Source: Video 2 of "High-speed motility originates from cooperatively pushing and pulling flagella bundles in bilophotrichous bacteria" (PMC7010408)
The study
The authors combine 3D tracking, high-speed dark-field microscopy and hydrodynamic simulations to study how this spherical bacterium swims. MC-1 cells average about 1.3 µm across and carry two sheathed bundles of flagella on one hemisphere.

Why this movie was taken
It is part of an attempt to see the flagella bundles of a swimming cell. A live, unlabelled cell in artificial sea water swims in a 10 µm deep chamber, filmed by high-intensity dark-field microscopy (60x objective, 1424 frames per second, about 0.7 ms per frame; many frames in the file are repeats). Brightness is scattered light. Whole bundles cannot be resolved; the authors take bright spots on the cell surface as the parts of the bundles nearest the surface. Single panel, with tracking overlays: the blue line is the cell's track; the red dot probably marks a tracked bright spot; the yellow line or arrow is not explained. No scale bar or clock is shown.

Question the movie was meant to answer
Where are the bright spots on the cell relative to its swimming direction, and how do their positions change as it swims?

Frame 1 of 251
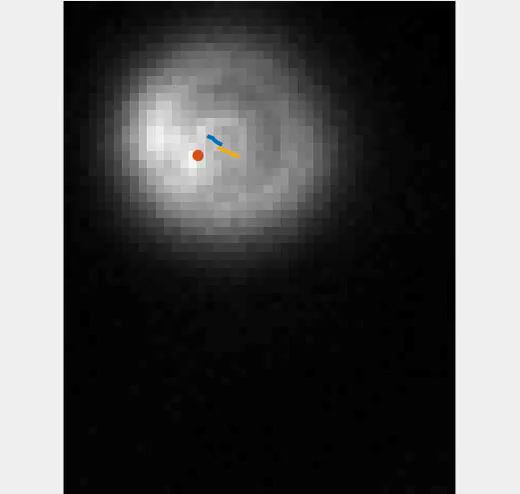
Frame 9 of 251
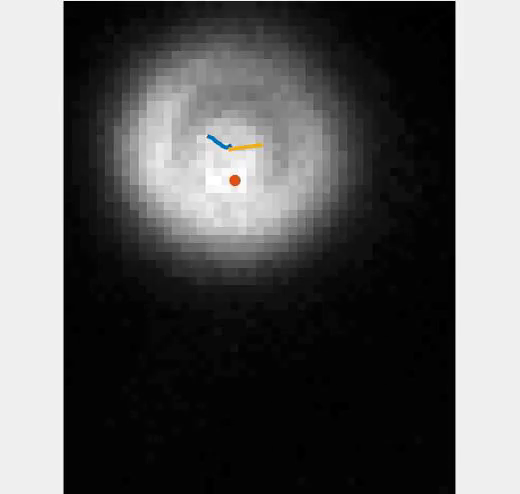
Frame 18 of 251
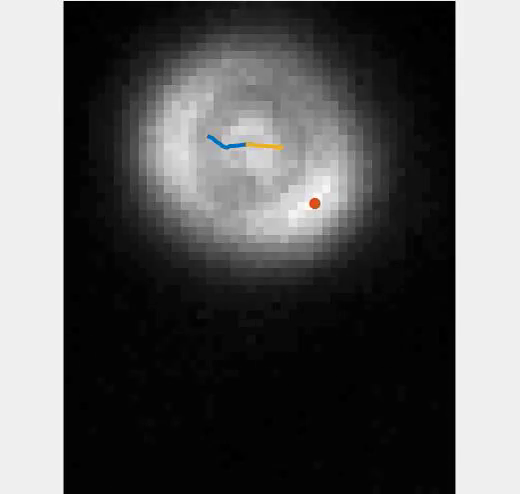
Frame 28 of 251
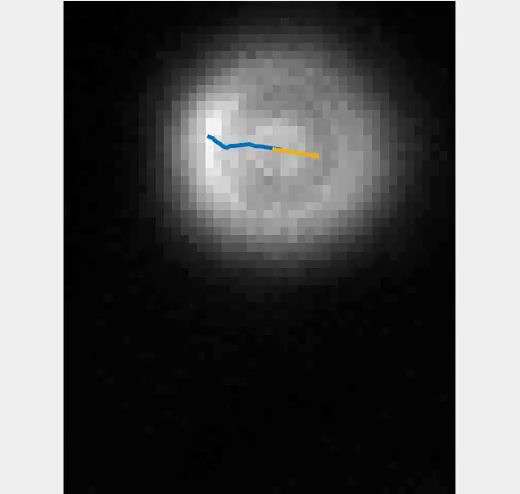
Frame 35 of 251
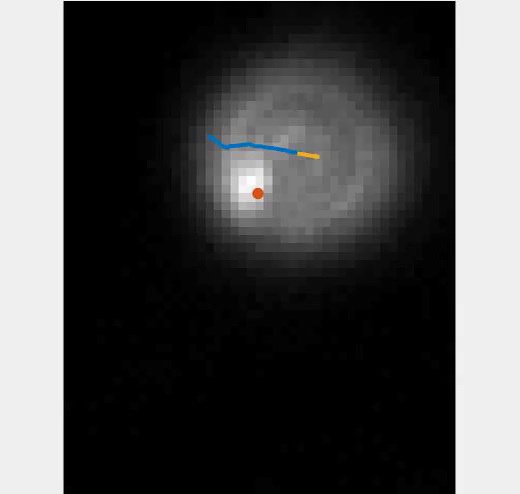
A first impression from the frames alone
Path and defocus together fit about one and a half turns of a helix seen nearly side-on, with its axis across the left-right runs. Seen: the cell runs one way with a broad halo (1-35), turns while the halo shrinks (43-57), runs back with a sharp ring whose centre fills near 100-116, turns again while the halo grows (149-163), runs the first way with a broad halo (171-199), and turns while it shrinks (206-227). Positions about one cycle apart differ mainly across the runs, by a little over one ring diameter. Geometry: in a side-on helix, depth extremes fall mid-run and depth changes fastest at the lateral turning points, in opposite directions at opposite sides. This explains why the halo widened at one bend and shrank at another, which Note 14 found inconsistent, and several in-plane slowings as motion along the viewing axis. With the ring taken as about 1.3 µm, the lateral radius is roughly 0.8 µm and the projected advance about 1.5 µm per turn. The second defocused run is less blurred than the first, so the axis probably also tilts in depth. Misfit: the first turn is a tight loop and the last bend curves the opposite way.

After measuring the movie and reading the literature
Blur supports the bacterium's side-on corkscrew path
In the one cell filmed, the image blurs and sharpens as expected if this round bacterium swims about one and a half turns of a corkscrew lying nearly flat in the image, a path the authors had already drawn; its turns look more tightly packed than the authors' average.

Limits first: this is 1 of 1 real cells over about 1.5 cycles, with no focus calibration, so depth is inferred and handedness is unknown.

A spherical bacterium on a side-on helix should zigzag in the image and move in and out of focus a quarter cycle out of step. The first reader proposed this for Video 2, and the pixels support it.

Video 2 has 117 distinct images. Video 1 is the same clip without dots, so I measured there and checked Video 2 (halo r 0.998, position r 1.000). Contrast appears rescaled per frame, so only within-frame shape was used. The halo is widest near 7 and 64 ms, mid-run. The ring centre is darkest near 24, 51 and 76 ms, at the lateral turns, and fills near 38 ms on the opposite run. The radial profiles vary along a single line, with the period of x and 87 degrees out of phase.

The strongest test fits no blur. A tilted helix fitted to x and y alone predicts the blur variable at |r| 0.991; a 30 degree phase error gives 0.88. No phase-randomised surrogate passed 0.92, and profiles at equal predicted depth match between cycles. The halo widens by 0.61-0.82 px per px of predicted depth, around the 0.68 expected from the 0.75 NA in Methods. A 17 degree tilt accounts for the sharper second blurred pass.

Some measurements fit less well. In-plane speed and blur speed anticorrelate only at -0.61. My period is 56.5 ms, not 52. Residuals are structured but do not reproduce the paper's 14.4 ms small helix, so the tight loop and last bend stay unexplained.

Little is new. The paper says that this track covers 1.6 periods of the large helix, and Figure 4C draws it side-on. Its other assay turns defocus into depth on other cells, following Taute et al.. What is added is support from blur and the missing numbers.

One number deserves a look. Pitch is only 0.91 diameters, against a reported mean pitch of 5.3 +/- 1.3 um at diameter 1.7 um. At camera scale the timing and speed lie near the 60 degree push-pull simulation, although this cell's pitch ratio is below all six in Table 2, and the figure scale bars would lower the speed. The simulated push-pull movie also shows a large tight helix (ratio 1.37), the push-push movie none. Whether this cell is unusual, affected by the chamber and light, or within normal spread is untested; the deposited 3D tracks could decide.

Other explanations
1. Rolling body or bundles changing scattering at constant depth. For: bright spots share the helix period (paper); no focus reference. Against: the concentric median profile, which suppresses spots, doubles in radius and retraces by predicted depth. 0.04.
2. Flat zigzag plus stage or focus oscillation near 18 Hz. For: no second object in view. Against: would need exactly the helix phase and tilt. 0.01.
3. Display rescaling or repeated frames. For: both exist. Against: repeats removed, profiles normalised; scaling cannot change a radius measured relative to its own peak. <0.01.
4. Chance agreement of smooth signals. For: very few independent cycles; the 95% surrogate level is already 0.77. Against: surrogate maximum 0.92. 0.01.
Misfits named by the first reader (tight loop, last bend): not explained by the single helix. Residuals peak near 11 ms in x and 9 and 20 ms in y. These do not agree with each other or with the 14.4 ms the paper gives for another cell, so the small helix is not confirmed; centring error from bright spots may contribute.

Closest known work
Nearest: PMC7010408 (source; opened): same clip, same helix, 52 ms, side-on drawing. Left as new: blur as supporting evidence, and this track's pitch/diameter ratio and tilt.
PMC4659942 (Taute et al. 2015; passages opened): bacterial 3D tracking from defocus patterns, noting earlier darkfield and phase-contrast versions. Same principle; calibrated, other organisms.
PMC6356978 (passages opened): two-bundle swimmer model for MO-1/MC-1; no measured helix of this cell.
PMC9365388 (passages opened): magnetotactic bacteria in confinement; my keyword search showed nothing on MC-1 helices.
PMC4557086 (abstract opening only): 3D position from rings of defocused fluorescent particles.

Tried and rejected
Video 2's overlay-filled pixels: the first centring failed with NaN; after masking they agreed with Video 1. Halo radius alone as depth: flat on the sharp side, so whole profiles were used. Handedness: two mirror solutions of equal cost. Small helix: residual peaks disagree between x and y, not claimed. In-plane slowing as motion along the viewing axis: only partly supported (r -0.61). The first reader's 'Note 14' was not available to check.

